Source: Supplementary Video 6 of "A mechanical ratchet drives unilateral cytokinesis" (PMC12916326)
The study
The authors ask how very large, yolk-anchored zebrafish (Danio rerio) embryonic cells divide using a contractile actin band that has loose ends and never closes into a ring. They image actin and microtubules, and use laser cuts, drugs and measurements of cytoplasm mechanics.

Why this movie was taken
It shows an embryo treated with cycloheximide, a translation inhibitor used to arrest the cell cycle in interphase, here of the first division. The paper uses "interphase" for the phase when microtubule asters span the cytoplasm, and "M-phase" for when spindles are present. A whole cycle normally lasts 15-20 min. After a title card, two grey panels show microtubules (left) and actin (right). The markers are probably DCX-GFP and utrophin-mCherry, as in the paper's other figures, but this is not stated for this movie. Frames are z-projections, probably a side view as in the related figure. The clock is in minutes and reads 49 min at the end; its zero point and the frame interval are not stated. Scale bar 50 µm.

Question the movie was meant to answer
What happens to the actin band and the surrounding cytoplasm over time when the embryo is held in interphase?

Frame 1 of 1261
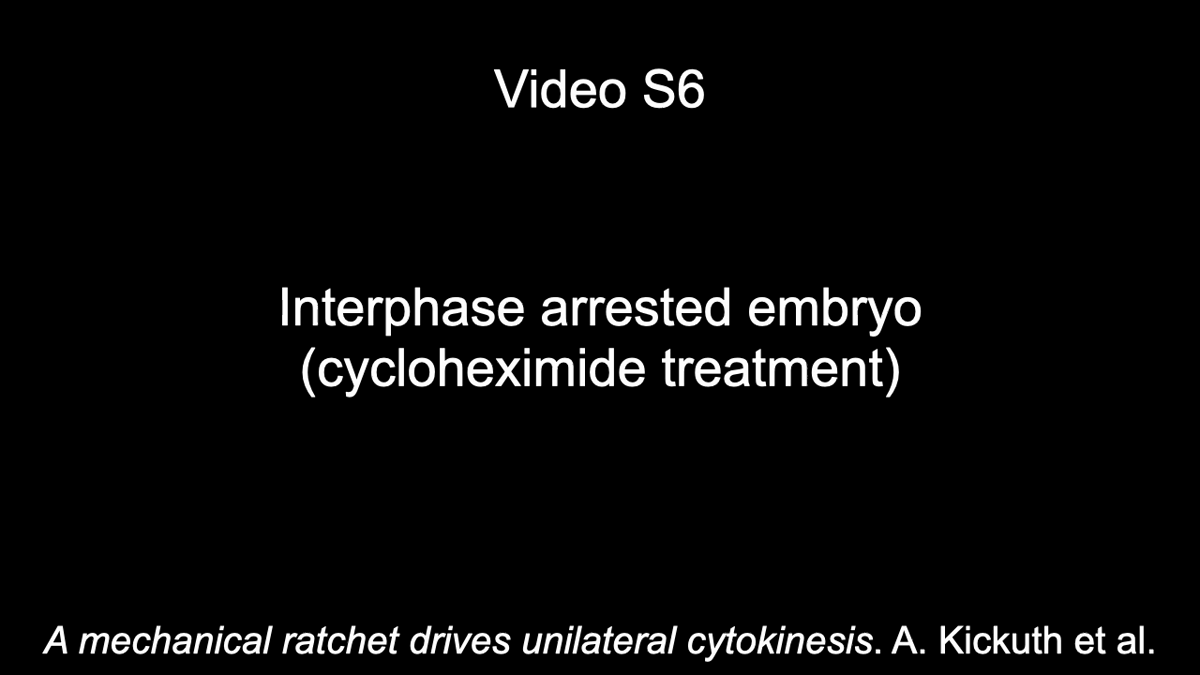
The one-cell zebrafish embryo is a cap of cytoplasm, the blastodisc, sitting on a yolk far too large to cleave. Its first division is therefore partial: an actomyosin band assembles at the cortex midway between the two spindle poles, and its loose ends lengthen toward the yolk as the furrow cuts inward from the animal pole. With no closed ring, the band needs something to pull against, and the surrounding cytoplasm is a plausible anchor. In other embryos, large interphase asters are thought to stiffen cytoplasm, and their shrinkage at M-phase entry to soften it.

Early cleavage cycles alternate rapidly between these phases and depend on freshly translated cyclin B to activate Cdk1. Cycloheximide blocks that synthesis [PMC12979205], so the embryo should stay in interphase, well beyond the usual 15-20 min cycle. The asters need not stay put, though: in zebrafish embryos arrested this way with cytochalasin B added, neighbouring asters invaded each other within about 15 min [PMC12979205]. The experiment can then ask whether a band held in this state keeps its shape, ingresses, or falls apart, and whether the microtubule network persists around it.

This opening frame is only a title card naming the arrest and the drug. It shows no cell, so the state of the asters and band, and whether the arrest worked, cannot yet be judged.

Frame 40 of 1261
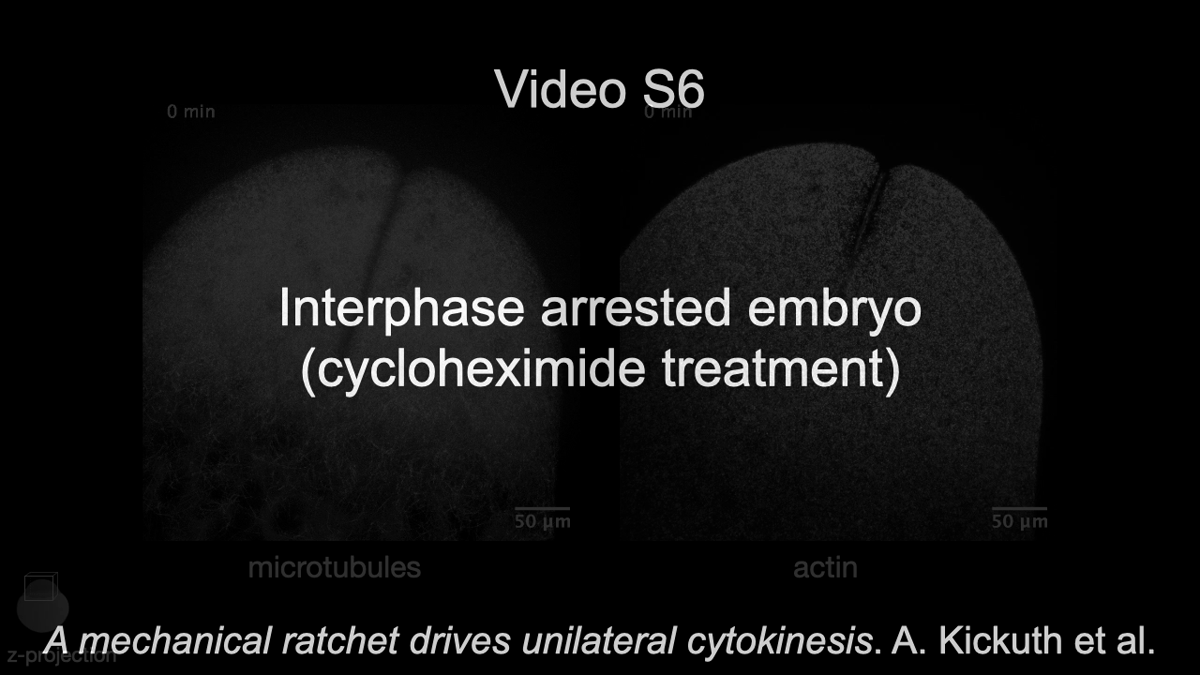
The embryo has already begun its first cleavage when the clock starts. At 0 min a shallow notch indents the animal pole between two shoulders of the domed blastodisc, and a thin, straight actin line runs from it toward the yolk between two actin-poor strips. This is most likely the contractile band, seen along the cell surface: in the untreated embryos of this study the band first appears as just such a line, with actin cleared on both sides. The signals that position the furrow have therefore already acted, which fits an arrest in the interphase that follows the first mitosis.

Microtubule signal fills both halves of the cytoplasm, and no spindle is apparent, as expected if large asters span the cell. A microtubule-poor line continues below the notch toward the yolk and is probably the zone where the two asters meet. Fine filaments surround dark, rounded gaps in the deeper cytoplasm, probably yolk granules.

The picture is still fading in, so the band's full length cannot be judged, and nothing can be said yet about ingression or the arrest holding.

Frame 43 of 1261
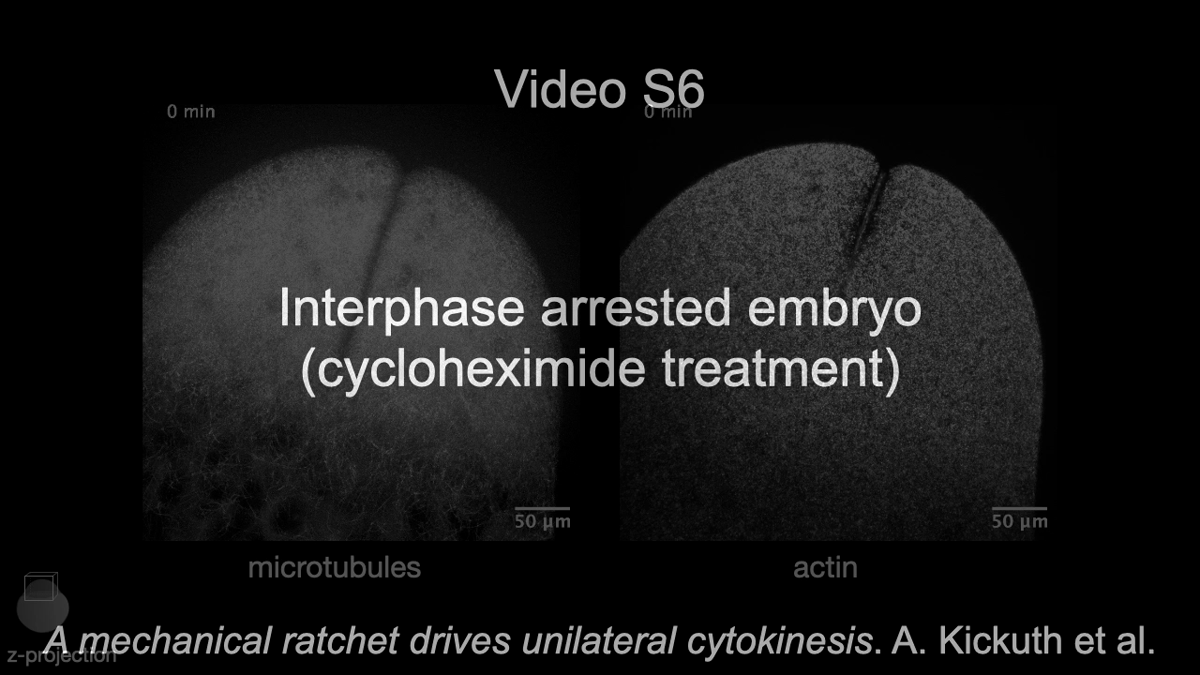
The embryo has not changed: the clock still reads 0 min, and both signals brighten together only because the picture is fading in, so this is not microtubule or actin assembly.

The clearer view does strengthen the case for interphase at the start. A fine, dense microtubule network fills both halves of the blastodisc and continues as separate filaments among the dark gaps near the yolk, with no spindle visible. Such a network could stiffen the cytoplasm on either side of the furrow, though its mechanics cannot be read from this image.

The actin band stands out a little better as a fine line along the middle of its actin-poor strip. The microtubule-poor line reaches deeper than the band, so the boundary between the two asters is probably laid down ahead of it. In other work on zebrafish, a microtubule-free zone also marks the site of the initiating furrow [PMC2686166], and asters divide the cytoplasm before the furrow ingresses [PMC12979205].

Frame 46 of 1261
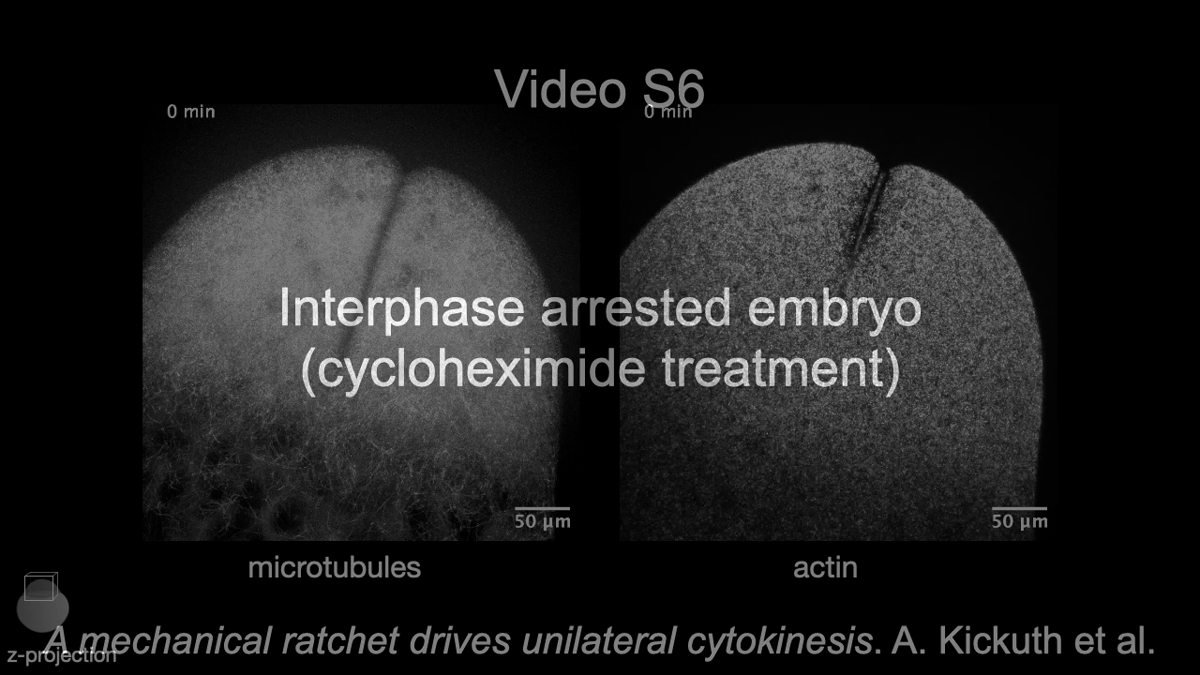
The embryo is still at its starting state: the clock reads 0 min, and the notch, the actin band and the outline of the blastodisc are unchanged. The stronger microtubule and actin signals come from the continuing fade-in, so they say nothing about polymer assembly or about whether the arrest holds.

The clearer picture shows that the microtubule network runs out to the cortex, where short filaments stand out along both shoulders, and down among the yolk-side gaps. Asters that fill the cell this completely fit interphase, and probably leave the band flanked by filament-rich cytoplasm on both sides. A few small microtubule-poor patches within each half are probably yolk granules or other organelles that exclude filaments, though nuclei cannot be ruled out.

The microtubule-poor line runs about twice as far toward the yolk as the actin-cleared strip, which suits a boundary between two asters that precedes the band.

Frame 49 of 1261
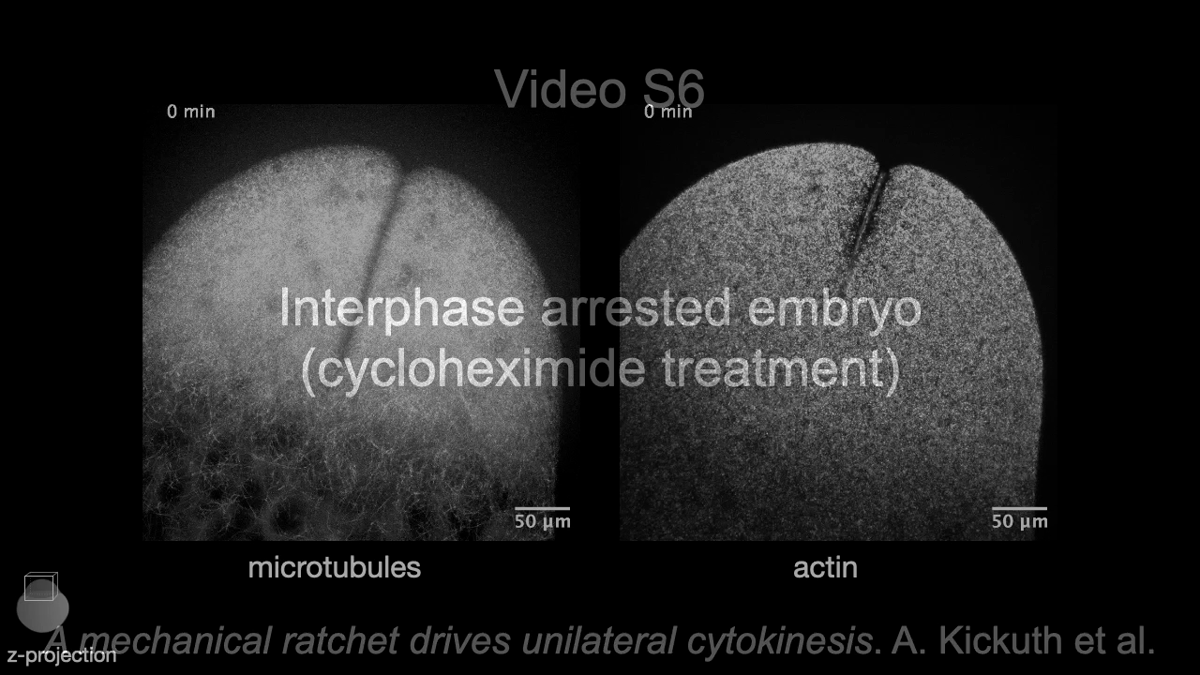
The embryo is still at its starting state: the clock reads 0 min, and the notch, the two shoulders, the actin band and the microtubule-poor line below them have not moved. Both signals are brighter only because of the fade-in, so this interval cannot test whether cycloheximide is holding the cell in interphase.

In the clearer picture, actin forms a fine speckle through both halves of the blastodisc but is scarce in a strip on either side of the band. These strips keep more signal than the fluid outside the embryo, so they are probably cortex cleared of actin rather than an open cleft. The open notch itself is still shallow, so ingression has barely begun even though a band is present. The microtubule network still fills both halves and flanks the line, the arrangement to compare with later times: if the arrest holds, it should persist well past a normal 15-20 min cycle.

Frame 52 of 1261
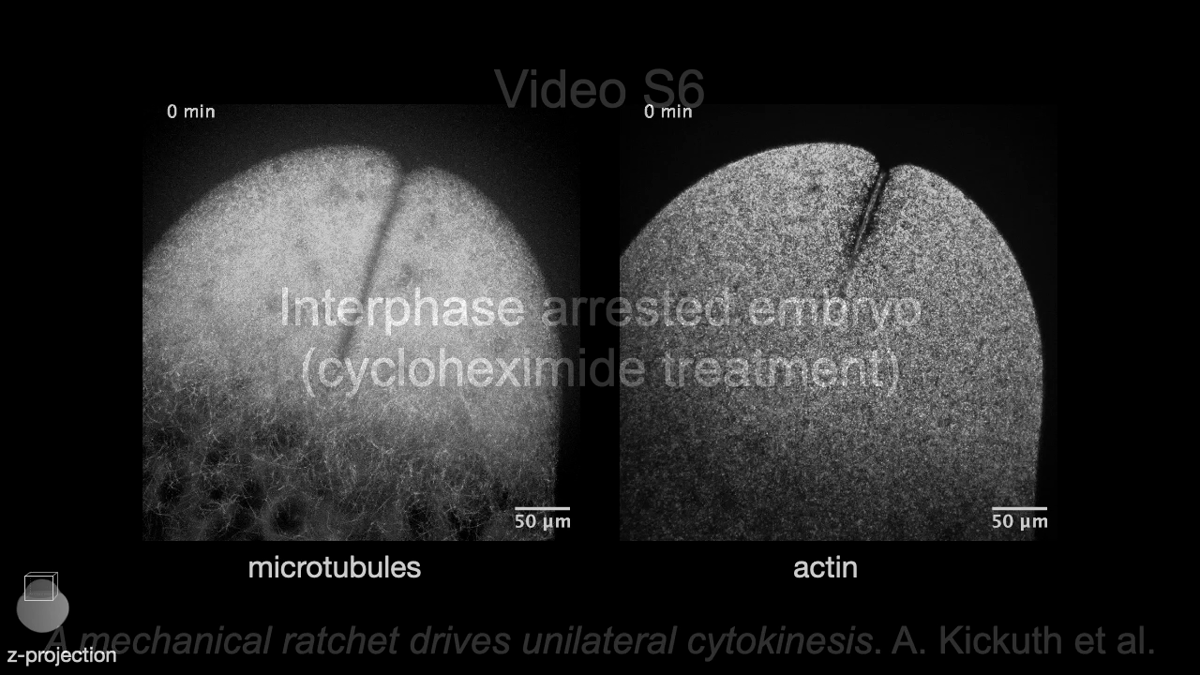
The embryo has not changed: the clock still reads 0 min, and the notch, shoulders, band and microtubule network are where they were. Both signals strengthen together as the picture fades in, so this is not polymer growth and says nothing yet about whether the arrest holds.

With the title fainter, the microtubule-poor line can be followed to its end, close to where the dense cytoplasm gives way to separate filaments among the yolk-side gaps. The actin band also continues faintly beyond its well-cleared upper stretch. Its loose, yolkward end therefore looks immature, with filaments present before the surrounding actin has fully cleared.

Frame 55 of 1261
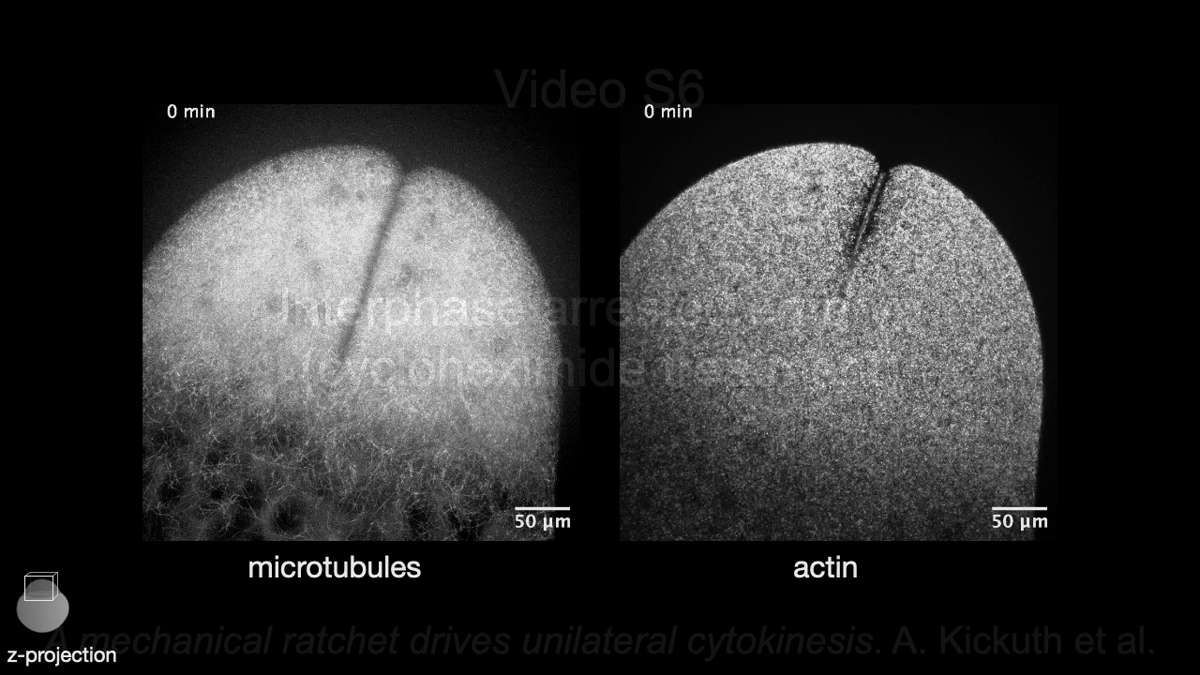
The embryo is still in its starting state: the clock reads 0 min, neither the band nor the microtubule network has moved, and the slight brightening is the last of the fade-in. Whether the arrest holds remains untested.

With the title almost gone, the microtubule-poor line has a clear lower end, about 180 µm below the notch. Below that end, the network runs across from one half to the other without a gap, so the two halves probably still share continuous cytoplasm there, as expected before cleavage is complete. The actin band is distinct for about 90 µm and can be traced faintly to about 125 µm, leaving roughly the deepest third of the microtubule-poor line without a clear actin counterpart. The boundary between the asters thus reaches further than the band, which would give the band a path to grow along.

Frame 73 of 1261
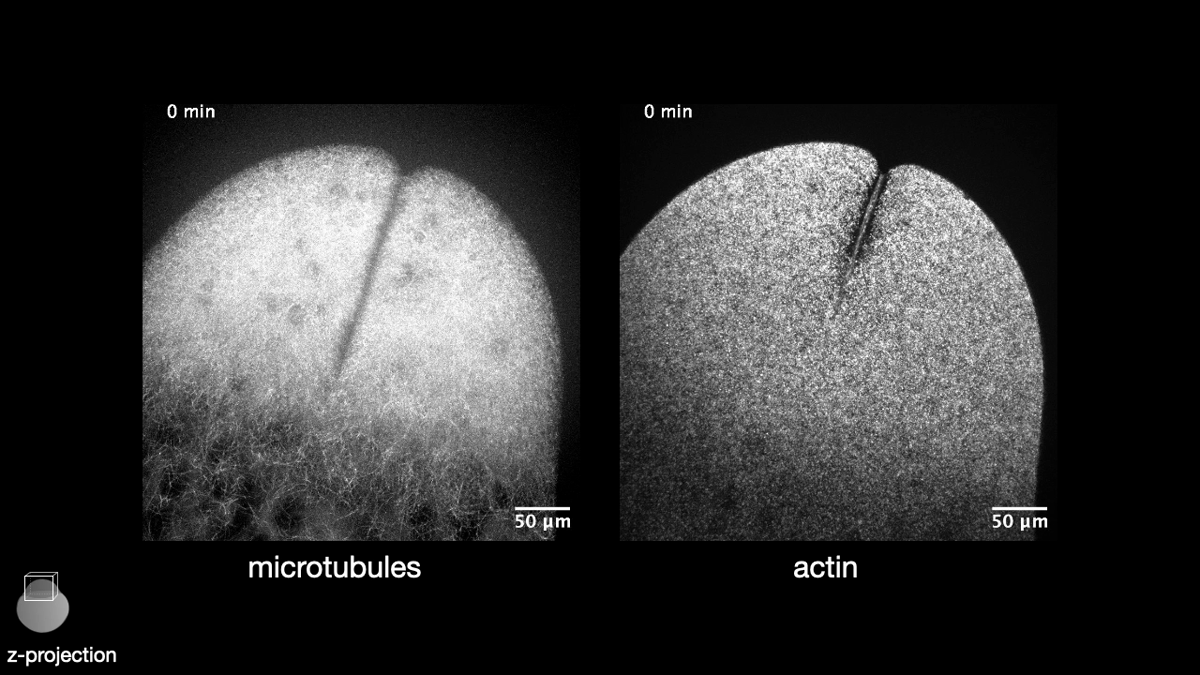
The embryo is now moving: its actin band starts to lengthen toward the yolk while interphase-like microtubules still fill the cytoplasm. The actin-cleared strip and the lower end of the microtubule-poor line each advance by perhaps 5-10 µm. The notch and shoulders hardly move, so the whole embryo has not simply shifted, and the furrow is not yet visibly deepening. The clock still reads 0 min; at its later pace, this took about 20 s.

The two fronts advance together, so actin clearing, band growth and the microtubule-poor zone are probably coupled, with the zone between the asters running ahead of the band's loose end.

Filaments near the yolk rearrange while the network as a whole persists. Early band growth therefore does not require the asters to disappear first, but it is too soon to judge the arrest.

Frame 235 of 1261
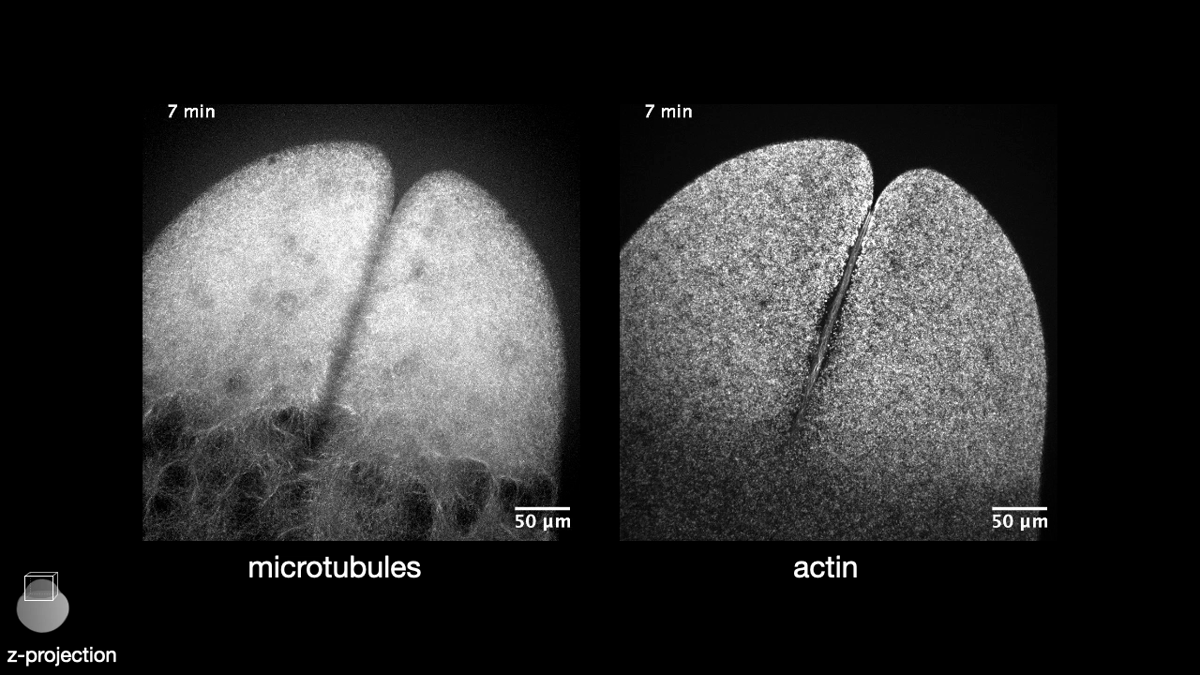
The embryo lengthens its actin band toward the yolk while the band is already contracting along its length. Over about 7 min its yolkward end advances by roughly 120-150 µm, and the line becomes brighter and more fibrous, as if filaments are being added or bundled. Meanwhile actin speckles within the band slide the other way, toward the animal pole: they are nearly still by the notch but move at 7-10 µm/min further down by 4-7 min. Actin well to either side shows no such flow. The band therefore shortens internally while new material extends its loose end.

Ingression is clearer at the animal pole, where the notch drops by about 25 µm between rounder shoulders. The microtubule-poor zone lengthens too, but the actin end nearly catches up, so this zone probably marks the band's path ahead of its tip.

Near the yolk, filaments now outline larger, sharper rounded gaps, probably yolk granules separating from cytoplasm. The microtubule network stays dense with no spindle, but seven minutes is too short to confirm the arrest.

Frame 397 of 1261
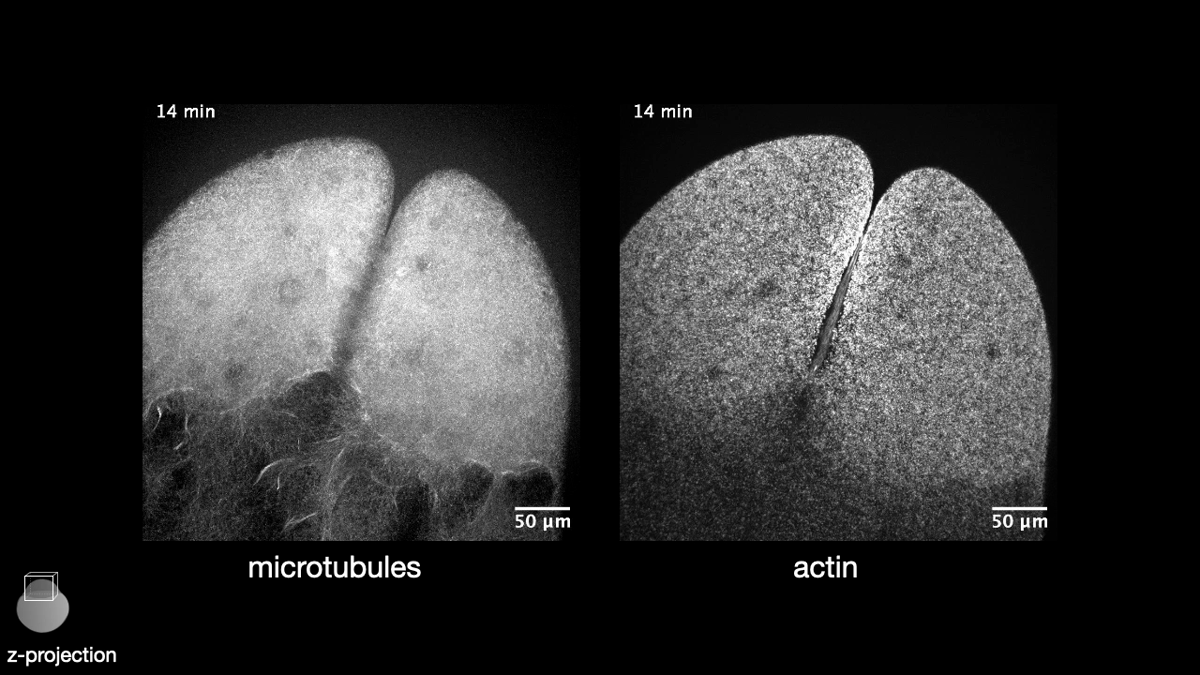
The embryo now draws its actin band shorter, even though interphase-like microtubules still fill both halves. The band keeps lengthening until about 9 min; then its deepest stretch dims and breaks from view, and by 14 min the visible end lies roughly 90 µm nearer the animal pole. Dimming accounts for part of this, but real contraction contributes: actin speckles in the remaining strand slide toward the animal pole at about 1 µm/min near the notch and about 9 µm/min near the loose end. The strand also looks thicker and more ribbon-like.

The yolk-side boundary of dense cytoplasm rises into a peak at the furrow base. Microtubule-rich material there moves the same way at up to about 7 µm/min, against 0-2 µm/min well to the side. This suggests that the band's end is coupled to its surroundings and drags them along, though yolk and cytoplasm separating on their own could add to it. Nearer the surface, the furrow walls press together and their actin edges brighten, while the notch descends only slightly.

No spindle appears and the network stays dense, supporting the arrest, though 14 min is still shorter than a normal cycle. A microtubule-filled cytoplasm evidently doesn't keep the band at a fixed length.

